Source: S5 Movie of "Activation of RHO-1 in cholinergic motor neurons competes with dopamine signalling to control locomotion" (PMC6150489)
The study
The authors use adult C. elegans to ask how the small GTPase RHO-1, acting in cholinergic neurons, and dopamine signalling each influence locomotion. They measure body curvature by tracking single worms, and dispersal on plates.

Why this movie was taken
It is the representative locomotion recording for a gene add-back strain. The worm carries constitutively active RHO-1 (G14V) under the unc-17 promoter (cholinergic neurons), the dat-1(ok157) mutation, which removes functional dopamine re-uptake transporter, and a transgene with a genomic fragment containing wild-type dat-1. Two such lines were made; which one is shown is not stated. Single view of a worm on an agar surface, with no fluorescent signal displayed. For tracking, 1-day-old adults were placed singly on plates with an OP50 bacterial lawn, left 30 min and recorded for 5 min with Worm Tracker 2.0.4; that this clip comes from such a recording is likely but not stated. Frame interval and scale are not given.

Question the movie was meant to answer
What posture and body bends does a worm of this genotype show as it moves, and how does it travel over the surface?

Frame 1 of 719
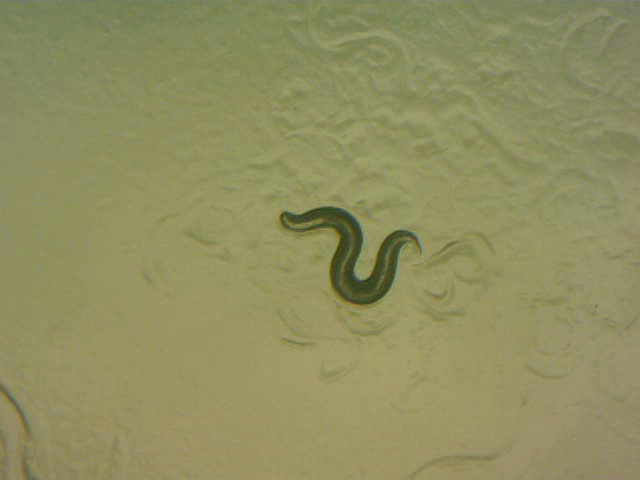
The worm crawls by passing bends along its body: cholinergic motor neurons excite body-wall muscle on one side while driving GABAergic neurons that relax the other, and proprioceptive feedback helps carry each bend along. From other work, active RHO-1 in these neurons raises acetylcholine release, partly by inhibiting the diacylglycerol kinase DGK-1, and so tends to deepen bends. Dopamine from mechanosensory neurons that sense the bacterial lawn tunes the same motor circuit through DOP-1 and DOP-3 receptors, and DAT-1 ends that signal by taking dopamine back up. This animal has constitutively active RHO-1 in its cholinergic neurons and wild-type dat-1 added back to a dat-1 mutant, so its gait tests what restored re-uptake does against that background.

Here the worm holds a strongly flexed S, with a moderate bend behind the blunt head, a tight U in the midbody, and an opposite hook at the tapered tail. Muscle on alternate sides is therefore probably shortened strongly in successive regions, as expected with high cholinergic drive. Curved grooves around the body suggest repeated deep bending nearby, though this worm need not have made them all. One frame cannot show whether it is moving, or in which direction.

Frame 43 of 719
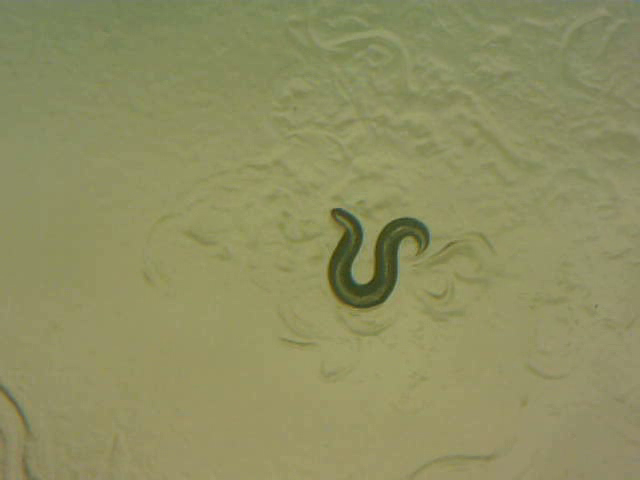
The worm is backing up: its head withdraws along the path the body already occupies, while the posterior is fed into a larger, tighter tail hook. The midbody U stays almost fixed on the agar as the body slides through it, so each bend moves headward relative to the body, as expected for backward crawling. The bend behind the head is nearly used up by the end, and the tail tip itself gains little ground because the posterior curls round it.

In other work, backward waves are driven by cholinergic A-type motor neurons under command interneurons such as AVA. These motor neurons use unc-17, so they should carry active RHO-1, and enhanced acetylcholine release may contribute to the deep tail flexion. Nothing visible shows what triggered the reversal. Bends still propagate in order, so this genotype is not simply locked in contraction, but one reversal cannot show how dat-1 add-back contributes.

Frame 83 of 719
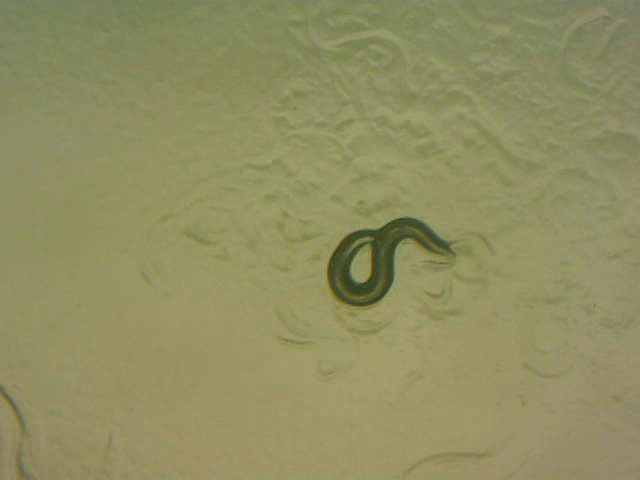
The worm has moved from its reversal into a deep turn, folding its anterior over until the head meets its own posterior body and closes a loop. The head first swings gradually from outward-pointing to upright, reversing the old neck bend; it then folds across quickly, adding to the midbody U so that the front half is bent to one side. Meanwhile the tail hook opens and the tail tip moves outward while the U barely shifts, so backing probably continues only slightly before the fold.

A reversal followed by this fold resembles an omega turn, which usually reorients the animal. In other work those turns are ventral and involve cholinergic SMD and RIV neurons, which should carry active RHO-1 here. Extra acetylcholine release could deepen the bend, but wild-type worms also make such turns, and the ventral side cannot be identified. Whether it leaves in a new direction is not yet shown.

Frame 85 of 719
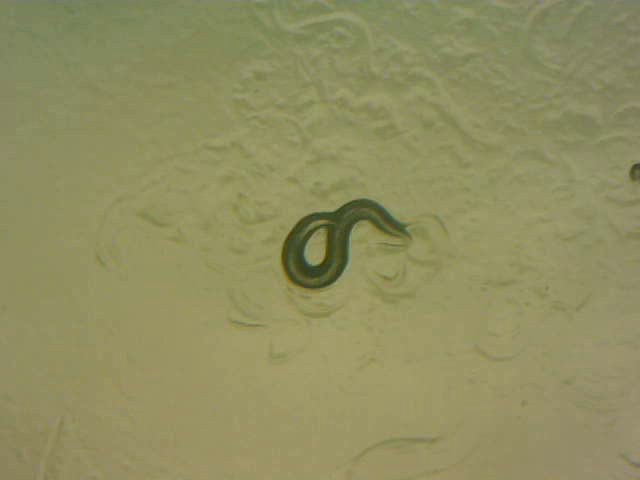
The worm holds its closed turn without visible progress: the head still rests against its own posterior body, the loop stays the same size, and the tail keeps its shallow opposite bend. Worm and surrounding grooves shift together, so this is the stage or camera recentring rather than travel.

Holding the loop means that muscle along the inner side of the front half probably stays shortened while the opposite side stays relaxed, with cholinergic excitation and GABAergic inhibition balanced to match. In other work, the head in an omega turn then slides along the body before forward crawling resumes, so this could be the brief closed phase of that turn. Strong acetylcholine release from neurons with active RHO-1 might prolong it, but two frames are too few to tell a normal pause from a stalled bend, and they say nothing new about restored dopamine re-uptake.

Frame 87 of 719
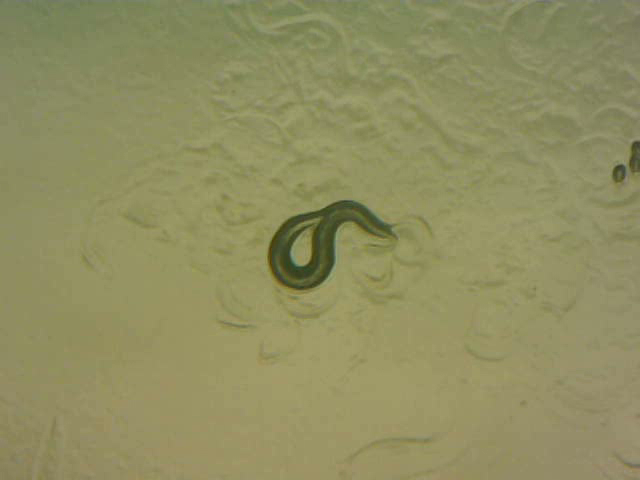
The closed turn is progressing again, though only slightly. The worm's neck has uncurled a little, so the head now meets the posterior body at a shallower angle, aimed more toward the tail, and the rounded loop has become a teardrop. The midbody U and tail tip barely move relative to the nearby grooves, so the change lies mainly in the anterior and the worm is not yet crawling forward.

Head and neck muscles along the inner side of the bend are probably relaxing, or those opposite shortening, while midbody muscle keeps its strong flexion. The worm's own body may also deflect the head as it pushes against it. Either would fit the start of the head sliding past the posterior in an omega turn, and makes the earlier stillness look more like a brief pause than a stall. Anterior and midbody bends can still change separately despite active RHO-1, but this small step does not reveal what restored re-uptake contributes.

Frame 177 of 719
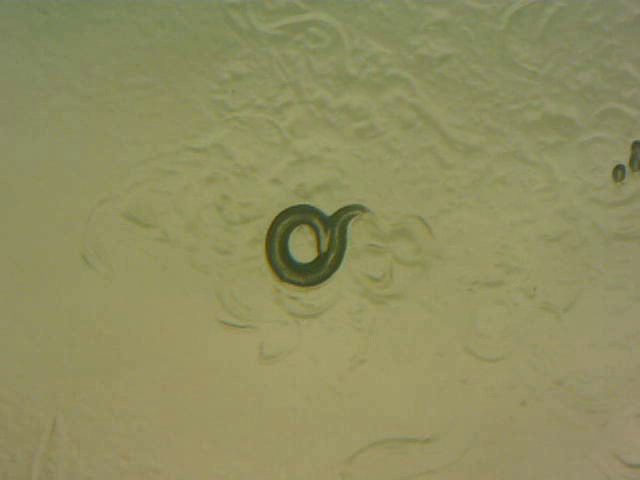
The worm has begun crawling forward, but into its own bend, so the turn tightens into a near-circular coil instead of opening. For roughly the first half of the interval only the head works: it slides a little toward the tail along the posterior until the snout just pokes past the outer edge, curls back, and reaches out again, while the midbody U and tail hold still. The tail tip then withdraws along the track the posterior just occupied, using up its opposite hook, as expected when the body advances and bends pass tailward. The head meanwhile turns inward, and late in the interval it tucks along the inner side of the posterior, pointing back toward the midbody, so it has not slid past the tail to open the turn.

Muscle on one side is therefore probably shortened along most of the body, with no lasting counter-bend at the head. In other work, cholinergic B-type motor neurons drive forward waves and SMD neurons help steer the head; both should carry active RHO-1, so strong acetylcholine release could sustain this curl. Wild-type worms also coil briefly. Dopamine can restrain acetylcholine release through DOP-3 (PMC5638609), so restored re-uptake, by clearing dopamine, would be expected to permit such a coil rather than prevent it.

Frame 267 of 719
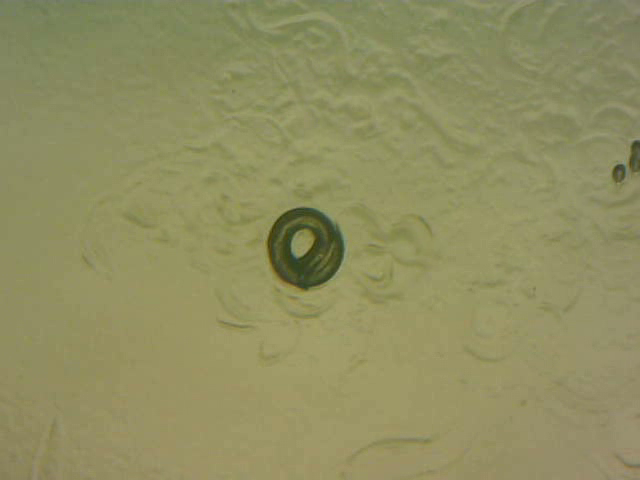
The worm keeps crawling forward inside its own coil, winding into a spiral of more than one turn, until its head starts to break out across its own body. The tail tip draws in along the posterior's track until it lies flush with the ring, while the head slides along the inner side of the posterior and then the midbody, narrowing the central gap. Late in the interval the anterior straightens, and the snout crosses the midbody and just emerges outside; whether it passes over or under is unclear.

Bending to one side therefore outlasts a full body turn, while the ring barely moves over the agar, so this propulsion produces almost no dispersal. Sustained acetylcholine release from neurons with active RHO-1 could keep the inner muscle shortened. The late straightening suggests that head muscle is relaxing on that side or contracting on the other, so the coil is not a fixed contraction, but whether a counter-bend will follow along the body cannot be told from the head alone. The contribution of restored re-uptake to this prolonged coiling cannot be judged without a comparison strain.

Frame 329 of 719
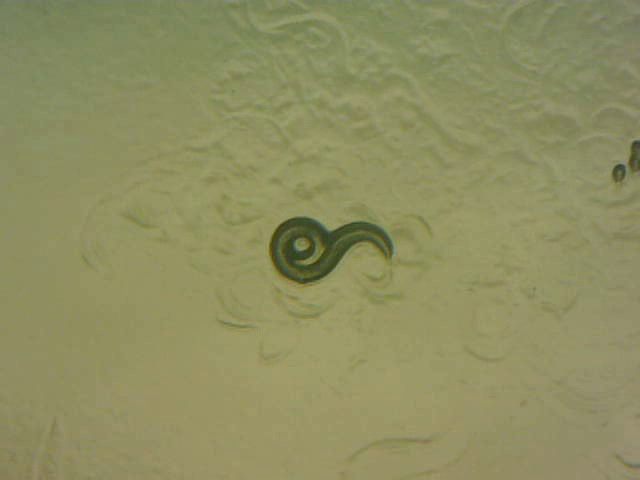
The worm abandons its push outward and reverses, backing out of the coil tail-first. For roughly the first half of the interval the snout only probes: it pokes past the outer edge of the midbody, draws back and pokes out again while the ring hardly changes. The tapered tail then lifts quickly off the ring's outer side, extends and arches into a bend opposite to the coil, while the blunt head is pulled back into a tight inner curl.

The counter-bend that opens the coil thus starts at the tail rather than the head, as expected if A-type motor neurons have taken over from B-type; contact of the head with its own body may have helped trigger the switch, but that is a guess. The anterior stays curled while the posterior bends the other way, so muscle regions still act independently despite active RHO-1. The ring itself barely travels, so dispersal remains poor.

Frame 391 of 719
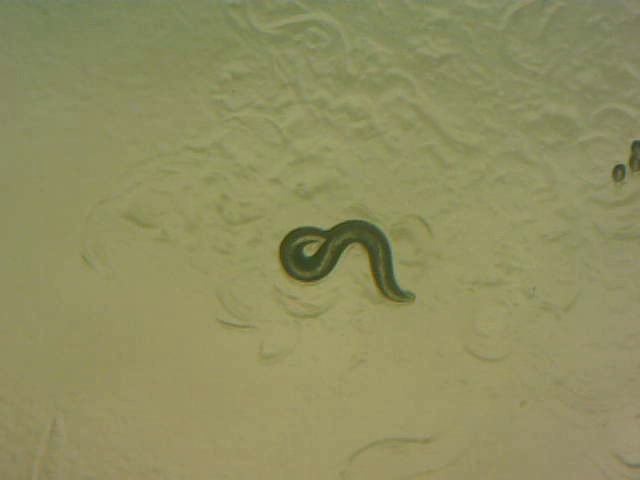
The worm keeps backing out of its coil, and the backward wave is now well formed. The tail extends steadily onto fresh agar while the arch behind the ring stays almost where it was, so the body slides through that bend and the bend moves headward relative to the body. By the end the tail tip has flexed outward, opposite to the arch, beginning the next bend. The coil pays out the body: the ring shrinks and the inner curl of the head loosens until the anterior spans the top of the loop, with the snout resting against the arch of the posterior body, so that the central gap becomes a teardrop closed by the head.

This strengthens the reading of a reversal over a brief tail flick. A-type motor neurons are probably exciting alternate sides in sequence, with GABAergic inhibition relaxing the opposing muscle. Enhanced acetylcholine release may deepen these bends, but it does not stop them alternating or a long-held coil from unwinding. The worm is gaining ground tail-first, but only modestly, and the share owed to restored re-uptake remains undetermined.

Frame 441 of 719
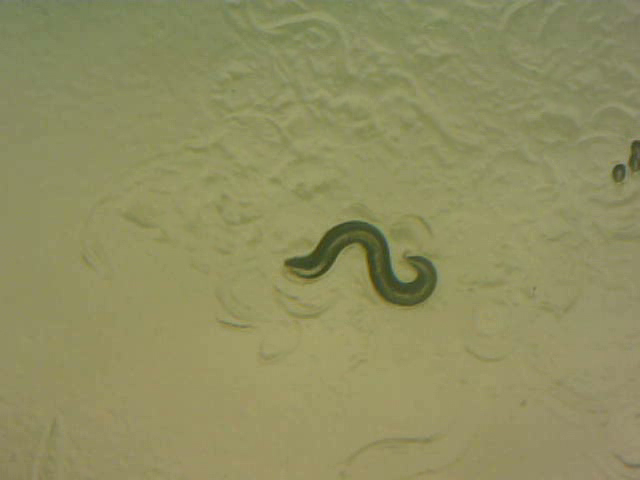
The worm completes its escape from the coil by backing steadily, drawing its anterior back around the path that the ring had occupied. The head soon separates from the posterior body, opening the loop, then retreats around the old curve, still hooked inward, until a quick outward swing leaves the bend behind it nearly gone and the snout pointing away from the body.

The main arch stays almost fixed on the agar as the body slides through it, so the backward wave is still running headward. A-type motor neurons are probably still driving it, and the anterior muscle can release its long-held curl. At the same time the tail flexes outward, then curls into a deep hook, much as in the first reversal, so much of the posterior's advance goes into curvature rather than distance. Active RHO-1 may deepen this flexion; the contribution of restored re-uptake remains unresolved.

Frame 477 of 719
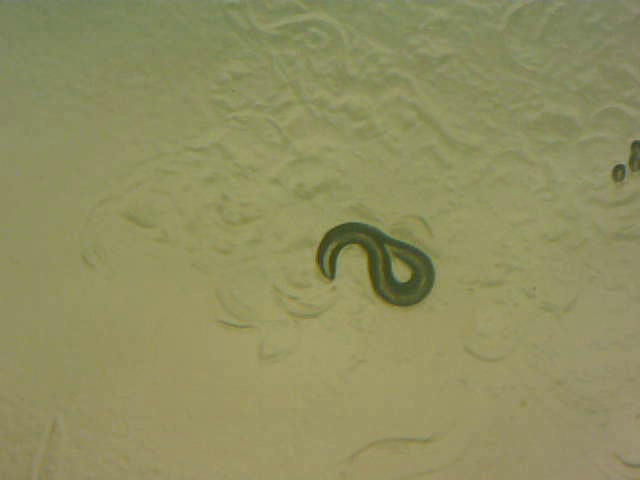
The worm carries its reversal into another deep flexion, with its two ends curling in opposite directions. The tail hook closes quickly until its tip meets the midbody, and the posterior then slides headward along that body wall, drawing the round loop into a teardrop. At about the same time the head swings from pointing outward to folding toward the inside of the main arch, erasing the slight counter-bend at the neck. After that fast phase, the head only draws in a little further while the arch and the tail bend stay nearly fixed on the agar, so backing probably continues but slowly.

The head fold recalls the one that ended the first reversal, so a second turn may be starting, perhaps through SMD or RIV neurons, though it has not closed. The tail loop probably reflects A-type drive, deepened by active RHO-1, and now directs backward movement against the worm's own body. Such bends waste propulsion; how much re-uptake has been restored, and whether that favours the loop, is not visible here.

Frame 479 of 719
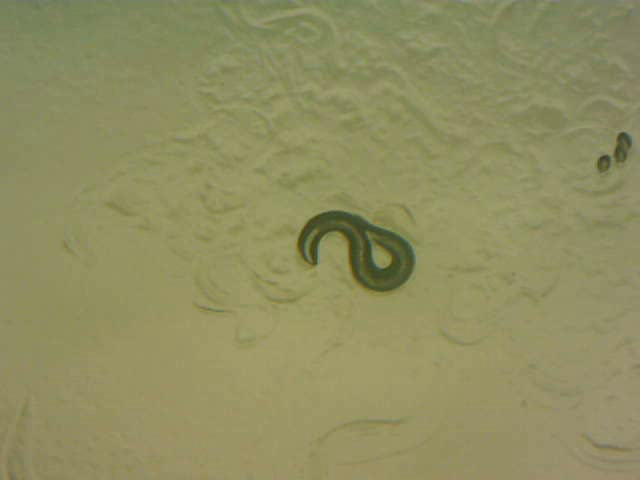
The worm holds its double flexion, with no visible crawling across these two frames. The head stays folded toward the inside of the main arch without touching the body, and the tail end still rests against the midbody, closing the same teardrop-shaped loop. Body and nearby grooves shift together, so the stage or camera has recentred and this displacement is not locomotion.

Holding two opposite bends means that muscle is probably kept shortened on one side along the anterior arch and on the other along the tail loop. Opposed activity in A-type and head motor neurons could sustain this, with active RHO-1 favouring strong acetylcholine release, while contact between tail and midbody may also resist further backing. The first reversal likewise ended in a short hold, so this may be a pause before a turn or change of direction. Two frames cannot separate that from a stall, and they add nothing about restored dopamine re-uptake.

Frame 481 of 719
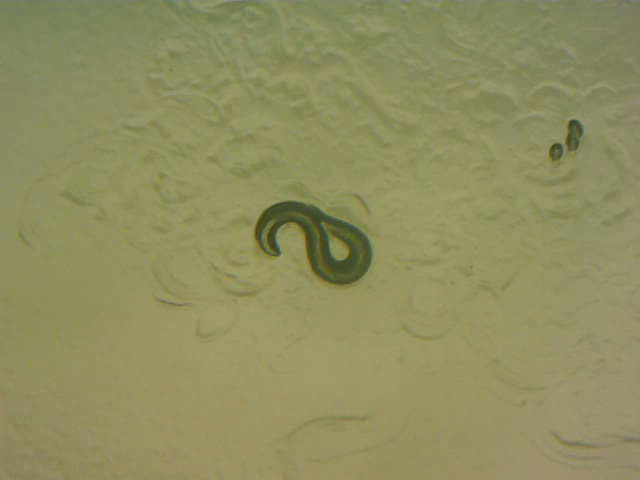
The worm remains in its double flexion, but its head curls slightly further toward the inside of the main arch. The snout, which pointed nearly straight back along the arch, now turns a little more inward without touching the body. The arch and the tail loop closed against the midbody keep their shape and move together with the nearby grooves, so the stage or camera has recentred again and the worm has not crawled.

Only head and neck muscle therefore seems to be changing, probably with the inner side shortening a little more, while the rest of the body holds its bends. Cholinergic head motor neurons such as SMD could drive this, and active RHO-1 may help the bend deepen. A step this small could be ordinary head probing or a slow approach to a second turn, and it cannot tell the two apart, though it shows the worm is not wholly stalled. It does not show what restored re-uptake contributes.

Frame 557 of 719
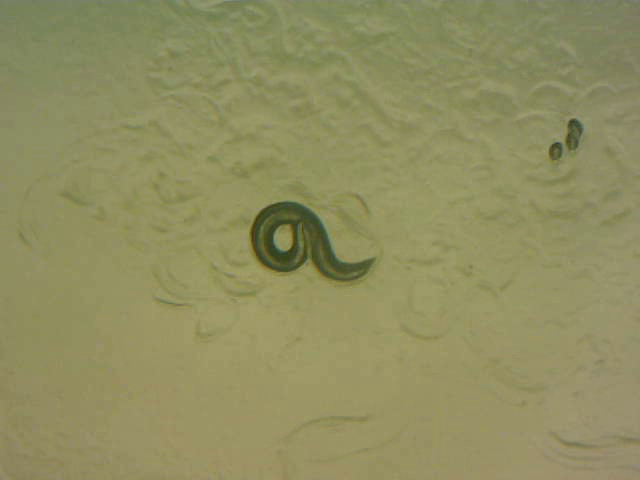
The worm ends its reversal and crawls forward into its own anterior bend, starting a second coil. At first the head swings outward and back in while the rest of the body holds, and the tail tip pokes just past the midbody, so slight backing probably continues. The tail then withdraws from its loop along its own track, while the head extends forward, curls inward, meets the midbody and turns up along its inner wall. The arch and posterior bend stay nearly fixed on the agar, so they pass tailward along the body.

Drive has probably shifted from A-type to B-type motor neurons, with head neurons such as SMD holding the curl. Followed from tail to head, this coil winds the opposite way to the first, which argues against a fixed one-sided bias unless the worm has rolled over. Strong acetylcholine release could deepen either coil. The worm again gains little ground, and what the dat-1 add-back contributes to that is not visible here.

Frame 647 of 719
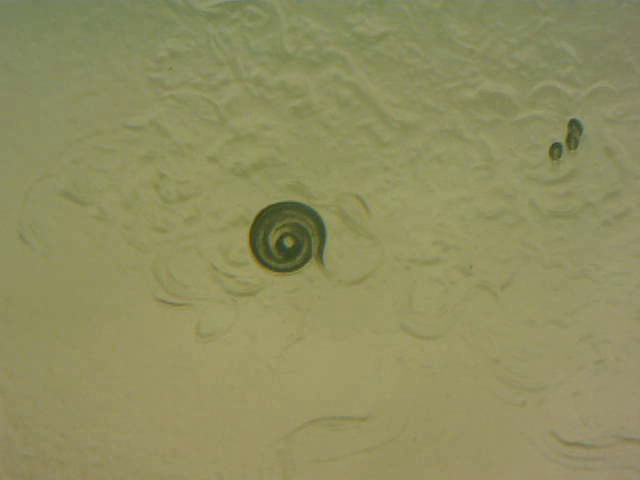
The worm winds its second coil into a tight spiral, crawling forward inside its own bend until almost the whole body curves one way. The tail tip withdraws along its own track, pauses briefly midway while the head straightens a little inside the ring, then draws in close to the ring, using up nearly all of the last opposite bend. The head meanwhile slides round the inner wall, passes a full turn and closes the central gap to a small hole.

Because the ring hardly moves over the agar, propulsion is again turned into coiling rather than dispersal. B-type motor neurons probably keep the wave passing tailward while head neurons such as SMD start no lasting counter-bend; active RHO-1 could sustain the inner-side contraction, although the body wall may also guide the head. A faint curved groove remains where the tail loop lay, suggesting this worm made at least some of the surrounding curved tracks. Coiling is therefore a recurring posture in this dat-1 add-back worm, but how much re-uptake the transgene restores is not visible here.

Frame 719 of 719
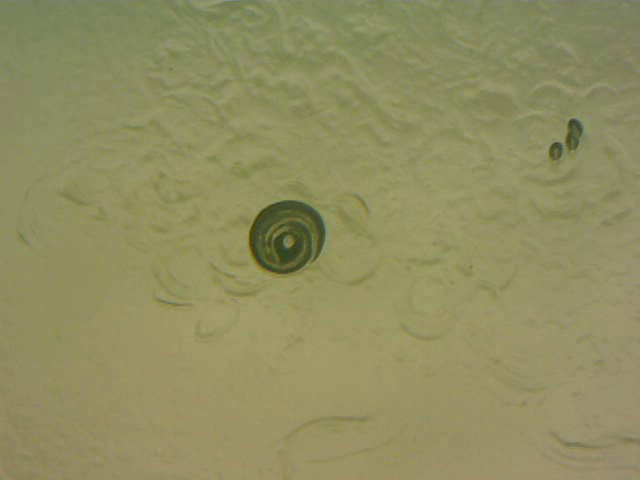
The worm finishes winding its second coil and ends the clip still inside it, with its head making repeated attempts to break out. The tail tip draws in slowly until it lies flush with the ring, so a little forward crawling probably continues. Meanwhile the head straightens across the body wall toward the outer rim, curls back, reaches across again and is being withdrawn at the end, while the ring stays in place on the agar. In the very last frames the tail tip comes slightly free of the ring.

Head and neck muscle therefore still switches sides while the rest of the body holds its one-sided bend, probably through cholinergic head neurons such as SMD acting separately from the ventral-cord motor neurons. Active RHO-1 may sustain that body bend. The same order, head probing and withdrawal and then the tail lifting off, opened the reversal out of the first coil, so another reversal may be starting, but the clip ends before any backing shows. Across the clip, this dat-1 add-back worm bends deeply, alternates coiling with reversals and disperses little; how much is due to restored re-uptake needs the comparison strains.

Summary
Cholinergic motor neurons excite muscle on one side of the worm while GABAergic neurons relax the other, so bends pass along the body; dopamine tunes this circuit and DAT-1 clears it. This worm combines active RHO-1 in cholinergic neurons with dat-1 added back. No frame interval is given, so times are frame numbers.

The worm backs up, then folds its head against its own posterior (by 83). It holds that loop while its head probes, then from about 131 crawls forward into its own bend and winds a spiral of more than one turn (by 267). After its snout probes outward (267–301), it backs out tail-first (by 329); the head leaves the loop at about 401. Its tail then curls until it meets the midbody (about 453). It next crawls forward into a second coil (from about 509), wound the opposite way, and ends there with its head probing and its tail tip just coming free (717–719). Enhanced acetylcholine release probably deepens these bends, but waves still pass in order in both directions.

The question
The worm shows deep bends, self-contacting loops and tight spirals, alternating with reversals (frames 87, 267, 391, 479, 719). Both directions of wave work, but forward crawling mostly winds the worm into its own bend, and reversals feed the tail into hooks. Judged against the surrounding grooves, its body centre ends about a quarter of a body length from where it began and never gets further than about 0.36.

The study's other clips give this meaning, one worm per strain. The greatest span of the body is typically 0.48 body lengths here, 0.46 in the worm with active RHO-1 alone, 0.71 in the one that also lacks dat-1, and 0.85 in wild type. The add-back worm thus resembles active RHO-1 alone: it coils, probes across its own body and backs out into a tail loop, as that worm does. This fits a model in which unremoved dopamine restrains the coiling, and restored re-uptake lets it return. In other work, dopamine acting through DOP-3 is proposed to reduce acetylcholine release from cord motor neurons, and it also dampens NCA channels, which lie downstream of Rho (PMC5638609). One clip per strain, and one of two add-back lines, cannot prove this.

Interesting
1. The two coils wind in opposite directions (frames 267 and 719). The fault may lie in starting a counter-bend, not in a fixed dorsal or ventral bias. I am fairly sure of the handedness, less of the cause. Scoring coil direction against vulva position in many worms, with calcium imaging of SMD neurons, would test it.

2. The worm leaves its first coil only by reversing, after its head repeatedly reaches across the body wall (267–329). Head probing, head withdrawal and the tail coming free recur in that order by 719, and the active RHO-1 worm also probes across its coil and then backs out. Self-contact may trigger the switch to A-type drive. This is a guess from few events. Touch-insensitive mutants, or silencing AVA, could test whether coils then last longer.

3. The head keeps switching sides while the body holds its bend (647–719). Head circuits may be less affected by active RHO-1, or simply less constrained mechanically. The observation is fairly firm, the explanation open. Expressing active RHO-1 only in head or only in ventral-cord cholinergic neurons would separate these.

